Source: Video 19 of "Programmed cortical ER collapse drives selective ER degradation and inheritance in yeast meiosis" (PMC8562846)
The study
The authors film live diploid Saccharomyces cerevisiae (SK1 strain) in sporulation medium, as they go through meiosis and form spores, and test what controls where the ER is. In yeast, part of the ER lies around the nucleus and part lies under the plasma membrane (cortical ER).

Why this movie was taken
It is the artificial-tether condition, to be compared with cells lacking the tether. Cells express Rtn1-GFP (green), an ER membrane protein common in cortical ER, and mCherry-HDEL (magenta), which marks the ER lumen; overlap looks white. They also express the plasma membrane protein Pil1 fused to an anti-GFP nanobody, meant to hold Rtn1-GFP at the cell edge. Nuclei are not labelled. Wide-field fluorescence, one image every 20 min; the printed clock runs from 00:00 to 20:00 (h:min), although the caption says 18 h 20 min, so the match of file to caption is not fully certain. Scale bar 2 µm.

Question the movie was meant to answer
When Rtn1 is artificially linked to the plasma membrane, how are Rtn1 and the ER lumen distributed in the cell over the course of meiosis?

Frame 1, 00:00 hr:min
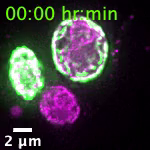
The ER of a yeast cell is one continuous membrane system: a nuclear envelope joined to tubules and sheets held against the plasma membrane by tether proteins. The reticulon Rtn1 favours curved tubules and sheet edges and is scarce in the nuclear envelope, while mCherry-HDEL fills the whole lumen. Meiosis divides the nucleus twice, and new membranes then enclose the products as spores within the mother cell, so ER must be either packaged or left outside. Here Pil1, a scaffold on the inner face of the plasma membrane, carries a nanobody that should grip the GFP on Rtn1, testing whether cortical ER can leave the edge when it is pinned there.

The cells appear not to have divided their nuclei yet. In the largest, Rtn1 and HDEL coincide in a nearly unbroken cortical band, with patches just inside, while an HDEL-rich, Rtn1-poor round profile is probably the nuclear envelope; the dim round area beside it is probably the vacuole. The narrow neighbour is so bright throughout that its cortical and internal ER are hard to separate. The lowest cell shows HDEL at its edge and around a probable nucleus, but almost no Rtn1-GFP, so the tether would have little to grip there. Cortical enrichment alone doesn't prove tethering, since Rtn1 is normally cortical.

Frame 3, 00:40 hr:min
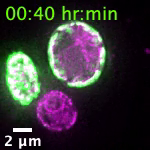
In the largest cell, the internal ER rearranges while most Rtn1 stays at the cortex. By 00:20 the single HDEL-rich profile has given way to two HDEL-outlined, Rtn1-poor profiles, one flattened under the cell edge and one along the side. They could be two lobes of a dividing nucleus, or one nucleus bent around the enlarged dim area, probably the vacuole. By 00:40 HDEL there is an irregular mass with strands along that side, so neither the number of nuclei nor the meiotic stage can be read.

The Rtn1 strands just inside the edge have largely gone, although a focus shift could also remove them. The cortical band persists as thick segments, still containing HDEL, and the break in its lower part stays put. That stability fits anchoring to Pil1, whose scaffolds are known to be nearly immobile, but untethered cortical ER could look the same this early.

The lowest cell keeps its round nuclear profile and HDEL-lined edge; the narrow cell is essentially unchanged.

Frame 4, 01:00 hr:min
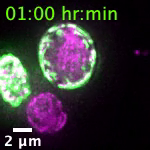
In the largest cell, ER lumen begins to leave the cortex while most Rtn1 stays there. At 00:40 strong HDEL still followed almost nine-tenths of the Rtn1 rim; by 01:00 it follows about seven-tenths, while HDEL in the interior brightens into a broad, grainy mass that is poor in Rtn1. Bleaching would not brighten the interior, so HDEL-bearing ER is probably moving inward from the edge, as cortical ER does when it collapses during meiosis. The mass may also include nuclear envelope, but no nuclei can be counted.

The Rtn1 layer thins little and its lower gap persists. Loops and patches of Rtn1 reappear just beneath the rim, some enclosing small dark spaces. They were present at 00:00 and absent at 00:20, so a change of optical plane, showing cortical ER on the curved cell surface, is at least as likely as new inward growth.

In the lowest cell, the clear nuclear ring is blurred and a curved HDEL line lies inside one edge. This may be remodelling or a new optical section; it does not establish nuclear division. The narrow cell, partly out of view, remains bright throughout.

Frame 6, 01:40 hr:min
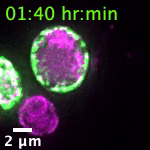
In the largest cell, untethered ER collapses away from the cortex while pinned Rtn1 stays behind. By 01:20 a wedge of HDEL-rich, Rtn1-poor ER sits under one end of the cell, with a fainter strand along the neighbouring side, and by 01:40 both curve around the smooth dim area, probably the vacuole. Over the same frames strong HDEL shrinks to about half of the Rtn1 rim, from almost nine-tenths at 00:40. A vacuole pushing the nuclear envelope aside could shape the mass, but would not explain why lumen leaves the edge. The timing and form resemble the study's untethered Rtn1 cell, where ER also gathers beside the vacuole, but there Rtn1 goes with it. In the study's wild-type cell with labelled chromatin, ER leaves the cortex as the nucleus divides, so the divisions are probably under way here too.

Many of the Rtn1 loops beneath the rim are gone again, but the main cortical segments and the gap between them keep their places. That contrast with the moving lumen is what anchoring predicts.

The lowest cell's round nuclear profile is back, single, so its loss at 01:00 was probably a focus effect, not division.

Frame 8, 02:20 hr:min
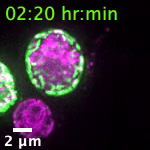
After the collapse, internal ER in the largest cell begins to resolve into small round profiles, while the main Rtn1 layer stays at the plasma membrane. By 02:00 the HDEL-rich, Rtn1-poor wedge has become a broad band along one side of the smooth dim area, probably vacuole. A dark-centred HDEL profile about 1 µm across appears at one end of the band at 02:00 and is still there at 02:20. It may be the envelope of a divided nucleus: the study's other tethered cell, with GFP-Scs2, shows several HDEL rings of this size soon after its internal ER has gathered to one side. Only this one is clear here, so nuclei can't be counted.

Strong HDEL now follows only about a third of the Rtn1 rim, so most of the withdrawal of lumen from the cortex is complete. Short Rtn1 strands beneath the rim, seen at 00:00 and 01:00 and largely missing between, are visible again. Their coming and going suits cortical ER above or below the midplane better than repeated growth and loss.

The lowest cell's single nuclear profile moves from the edge toward the centre, without visible division.

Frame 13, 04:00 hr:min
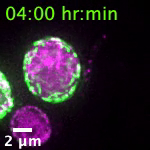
The tethered Rtn1 layer has now outlasted the inward collapse of the lumen by more than two hours. In the largest cell the main cortical segments and the gap between them hold their places through 04:00, although the layer looks more beaded along one side. Strong HDEL follows only about a third of that layer, with no further loss after 02:20, so the withdrawal was a single episode, not a steady bleaching of the rim. The short strands beneath the rim nearly vanish at 03:00, just as the HDEL-rich mass and the smooth dim area, probably vacuole, become sharply separated, then return to nearly the same places by 03:20. That argues for a change of optical plane.

HDEL-rich, Rtn1-poor ER stays on one side of the dim area and becomes patchier. At 02:40 and 03:00 dark-centred profiles lie within it, one at the side where it was seen before and at least one other near the top. They could be envelopes of divided nuclei, but they blur by 03:20 and cannot be counted reliably.

The lowest cell's nuclear outline shifts, then fades by 04:00, which may again be focus; no division is visible.

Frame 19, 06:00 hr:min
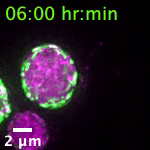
In the largest cell, internal ER becomes organised around several round bodies, probably nuclei inside forming spores, while Rtn1 stays at the cortex. The dense HDEL mass loosens from 04:20, and by 05:00 an HDEL ring about 1 µm across lies at one side of the vacuole. By 05:20 two larger HDEL-poor hollows have appeared, one beneath the top of the cell and one at the opposite side. The ring and hollows keep their places to 06:00. A dim centre ringed by HDEL also shows near the cell's middle at 04:40 to 05:00. At least three meiotic products are therefore plausible, though neither chromatin nor spore membranes are labelled.

The vacuole region stays a smooth, continuous haze beside this grainy ER, so it has not visibly broken up. Its contrast falls mainly because the ER mass dims.

Rtn1 does not follow the lumen: its main cortical segments and the lower gap hold their places. The short inner strands vanish at 04:20 and 05:40 and return afterward, supporting the focus explanation.

In the lowest cell, HDEL becomes more mottled and its edge less distinct, with no nuclear outline readable.

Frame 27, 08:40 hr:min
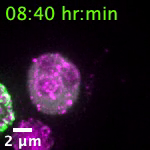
In the largest cell, the mother vacuole probably lyses and the pinned cortical Rtn1 layer comes apart, while ER inside round compartments, probably young spores, survives. The layer thins between 06:20 and 06:40, is still at the edge at 07:00, and by 07:20 is gone. Its GFP is not lost at that moment: total GFP stays level while GFP in the smooth region read as vacuole, previously excluded, rises more than threefold. GFP is therefore released and crosses the former vacuole boundary, as expected if lysis frees proteases that cut GFP from Rtn1. In other work, material left outside yeast spores is cleared as the vacuole lyses, and GFP, fairly resistant to its proteases, accumulates as free GFP (PMC6711709). Cleavage itself is not reported here.

Three compartments stay dark in the GFP haze, lie where the ring and hollows were before, and contain HDEL, the central one with an inner ring that is probably its nuclear envelope. Anchored Rtn1 was thus largely excluded from spores. A fourth could be out of focus. HDEL beads collect around the rim.

The narrow neighbour keeps its Rtn1 layer. The lowest cell gains a small HDEL ring near its edge, of uncertain identity.

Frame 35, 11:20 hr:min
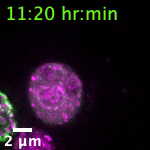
The spores keep their ER after the mother cell's anchored Rtn1 layer is lost, and one of them probably now has both nuclear and peripheral ER. In the largest cell's central spore, an HDEL-lined inner profile about 1 µm across, probably the nuclear envelope, blurs around 10:00 to 10:20. By 11:00 it lies within a clearer outer ring, which persists at 11:20. This outline is probably ER under the spore's plasma membrane, perhaps with a little Rtn1. It was partly visible earlier, so focus may explain its sharpening.

The mother's continuous Rtn1 rim does not return; only faint specks remain near the edge. All three compartments stay darker in GFP than the surrounding haze, so the released GFP has not entered them. HDEL beads outside the spores change position and cluster between frames, suggesting loose ER fragments or lumen-filled vesicles in lysed contents. GFP in the cell fades by about a quarter from 09:00 to 11:20 and HDEL by about an eighth. The neighbour's GFP fades by a similar amount, so bleaching can account for much of this.

The narrow neighbour still holds cortical Rtn1, so its layer has not been cleared. The lowest cell's small HDEL ring ends as bright patches, still unidentified.

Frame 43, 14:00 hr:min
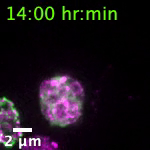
The mother cell collapses around its spores, and the leftover material is pressed into the spaces between them. Between 11:20 and 11:40 the largest cell loses about 15% of its width and height, probably a third of its volume, and then hardly shrinks further. The narrow neighbour keeps its beaded cortical Rtn1 and its visible part does not shrink, so neither focus nor the medium is a likely cause. The collapse comes more than four hours after the vacuole's contents and the cytoplasm appeared to mix. In another cell of the study, with a labelled vacuole membrane, the mother vacuole's outline is likewise lost about three hours before an abrupt collapse. The shrinkage is thus a later step, perhaps failure of the mother's plasma membrane.

Mixed GFP and HDEL signal brightens between three or four close-packed compartments. Total HDEL is unchanged across the step, so its brightening is concentration. Total GFP rises by almost half while the neighbour's does not, so some GFP had probably been quenched, plausibly by acid, and recovers.

By 14:00 both signals have faded by about a fifth, and so has the neighbour, so bleaching suffices to explain it. Shared borders prevent assigning the remaining GFP to spores or residue.

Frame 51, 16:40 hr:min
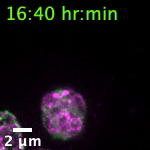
The ascus has settled into a quiet state, with its spores keeping internal ER inside a mother cell that no longer shrinks. An HDEL ring about 1 µm across in one lower compartment is clear around 15:00, blurs at 15:20 to 15:40, and is sharp again from 16:00, while a ring in an upper compartment is clearest when the lower one blurs. Spores lying at different depths, passing in and out of focus, explain this better than ER remodelling. The rings' size fits spore nuclear envelopes, though nuclei are unlabelled.

GFP-rich, HDEL-poor material stays as thin caps at the two ends of the ascus, probably residue derived from Rtn1-GFP outside the spores, although wall autofluorescence is possible. The mixed signal between compartments dims slightly, but so does the narrow neighbour's still beaded cortical Rtn1, so bleaching or focus may contribute and further degradation cannot be read from it. The large HDEL patches near one end persist, so any remaining breakdown of lumenal mCherry is slow.

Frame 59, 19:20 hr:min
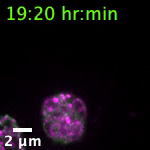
The spores keep their ER while the leftover material around them goes on slowly rearranging. HDEL still outlines a compartment at the upper side of the ascus and rings in the two lower ones; the left ring, fainter than the right, is readable at 18:00 and again at 19:20. With dimmer HDEL in the remaining upper region, four spores are plausible, but spore walls and nuclei are unlabelled. The rings sharpen and blur by turns, so focus still explains them better than remodelling.

One large HDEL patch at the upper end is elongated at 18:20, compact at 18:40, and two smaller beads at 19:00 and 19:20. Two touching vesicles or ER fragments separating in the lysed contents, or turning so that they no longer overlap, explain this without a vesicle dividing.

The GFP-rich caps fade, but the neighbour's cortical Rtn1 fades too, so bleaching or focus may contribute. A thin GFP arc follows the outer side of the upper compartment, but no complete Rtn1 ring forms around any spore. In the study's untethered Rtn1 cell, Rtn1 clearly outlines each spore at this stage, so the tether probably kept most Rtn1 outside, though faint Rtn1 inside cannot be excluded.

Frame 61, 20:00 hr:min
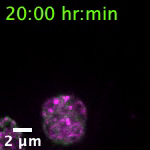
The ascus stays quiet: its spores keep their ER, and the lumen-filled remnants outside them mostly hold position. The exception is the pair of HDEL beads at the upper end, which are apart at 19:20 and 19:40 but touch again by 20:00. Repeated contact fits two neighbouring vesicles or ER fragments jostling in lysed contents, although overlap in depth could look the same. The two lower spores' HDEL rings dissolve into mottled signal, probably by leaving focus, as before.

Over the whole movie, this one cell kept tethered Rtn1 at its cortex until 07:00, although HDEL-rich, Rtn1-poor ER gathered inward between 01:00 and 02:20 and later lay in the spores. Release of GFP by 07:20 then left the spores dark in GFP. In the study's untethered cell, Rtn1 leaves the cortex with the lumen by about 01:40 and ends as an outline around each spore. The comparison supports the tether holding Rtn1 outside spores, but it rests on one cell of each kind, with nuclei unlabelled and the start of the two movies not matched to the same stage.

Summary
The yeast ER is one membrane system with a nuclear and a cortical part, and sporulation sorts it between spores and a discarded mother remnant. In the largest cell, Rtn1 and HDEL coincide at the cortex at 00:00, with an HDEL-rich, Rtn1-poor profile inside, probably nuclear envelope. Between 01:00 and 02:20 the lumen withdraws from the cortex and gathers beside a probable vacuole, while the Rtn1 segments hold their places, probably gripped by Pil1. From about 05:00 HDEL outlines several round bodies, probably nuclei in forming spores. By 07:20 the Rtn1 rim is gone and its GFP fills the cytoplasm and the former vacuole region but not three round compartments, as expected if the vacuole lyses around young spores. The cell shrinks sharply between 11:20 and 11:40, pressing residue between the compartments. To 20:00 the probable spores keep HDEL-lined ER while the residue slowly fades. The narrow neighbour keeps cortical Rtn1 with no clear spores, and the lowest cell shows almost no Rtn1-GFP.

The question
The movie largely answers this for one cell. With the tether, Rtn1 stays mainly cortical (00:00, 01:40, 06:00) until the rim is lost by 07:20. The ER lumen divides: some HDEL remains with the cortical segments, but most gathers inside, apart from Rtn1, and later lies in probable spores. Those compartments are dark in GFP from 07:20 to 11:20. In the study's untethered cell, Rtn1 instead leaves the cortex with the lumen by about 01:40 and later outlines every spore. The tether thus appears to hold Rtn1-bearing ER outside spores without stopping other ER from entering. Nuclei are unlabelled, so the divisions can't be timed, and small amounts of Rtn1 inside spores can't be excluded once residue surrounds them (14:00, 20:00).

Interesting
1. The cortical layer becomes HDEL-poor in one episode: strong HDEL follows about nine-tenths of the rim at 00:40 but only about a third from 02:20 onward, as internal HDEL brightens. Tethered Rtn1 membrane may stay while the ER connected to it is pulled inward, leaving a narrowed or cut-off lumen. Confidence is moderate for the loss, since interior brightening argues against bleaching although brightness is saturated in places, and low for the cause. Photobleaching HDEL at the rim would test continuity, and electron microscopy would show lumen width.

2. A gap in the lower rim persists until the rim is lost. It may mark plasma membrane lacking Pil1 scaffolds, perhaps an old bud site. The gap is clear; its cause is a guess. Labelled Pil1 and a bud-scar stain would test it.

3. Rim loss precedes the sharp shrinkage by more than four hours. At the first step total GFP is unchanged but it enters the former vacuole region; at the second, total GFP rises by almost half while HDEL stays level. This suggests lysis and release of partly quenched GFP, then collapse with recovery from quenching. Confidence in the order is high, in lysis at the first step moderate, in acid quenching low. A vacuole membrane marker, a pH sensor and protease-deficient *pep4* cells would separate lysis, quenching and digestion.

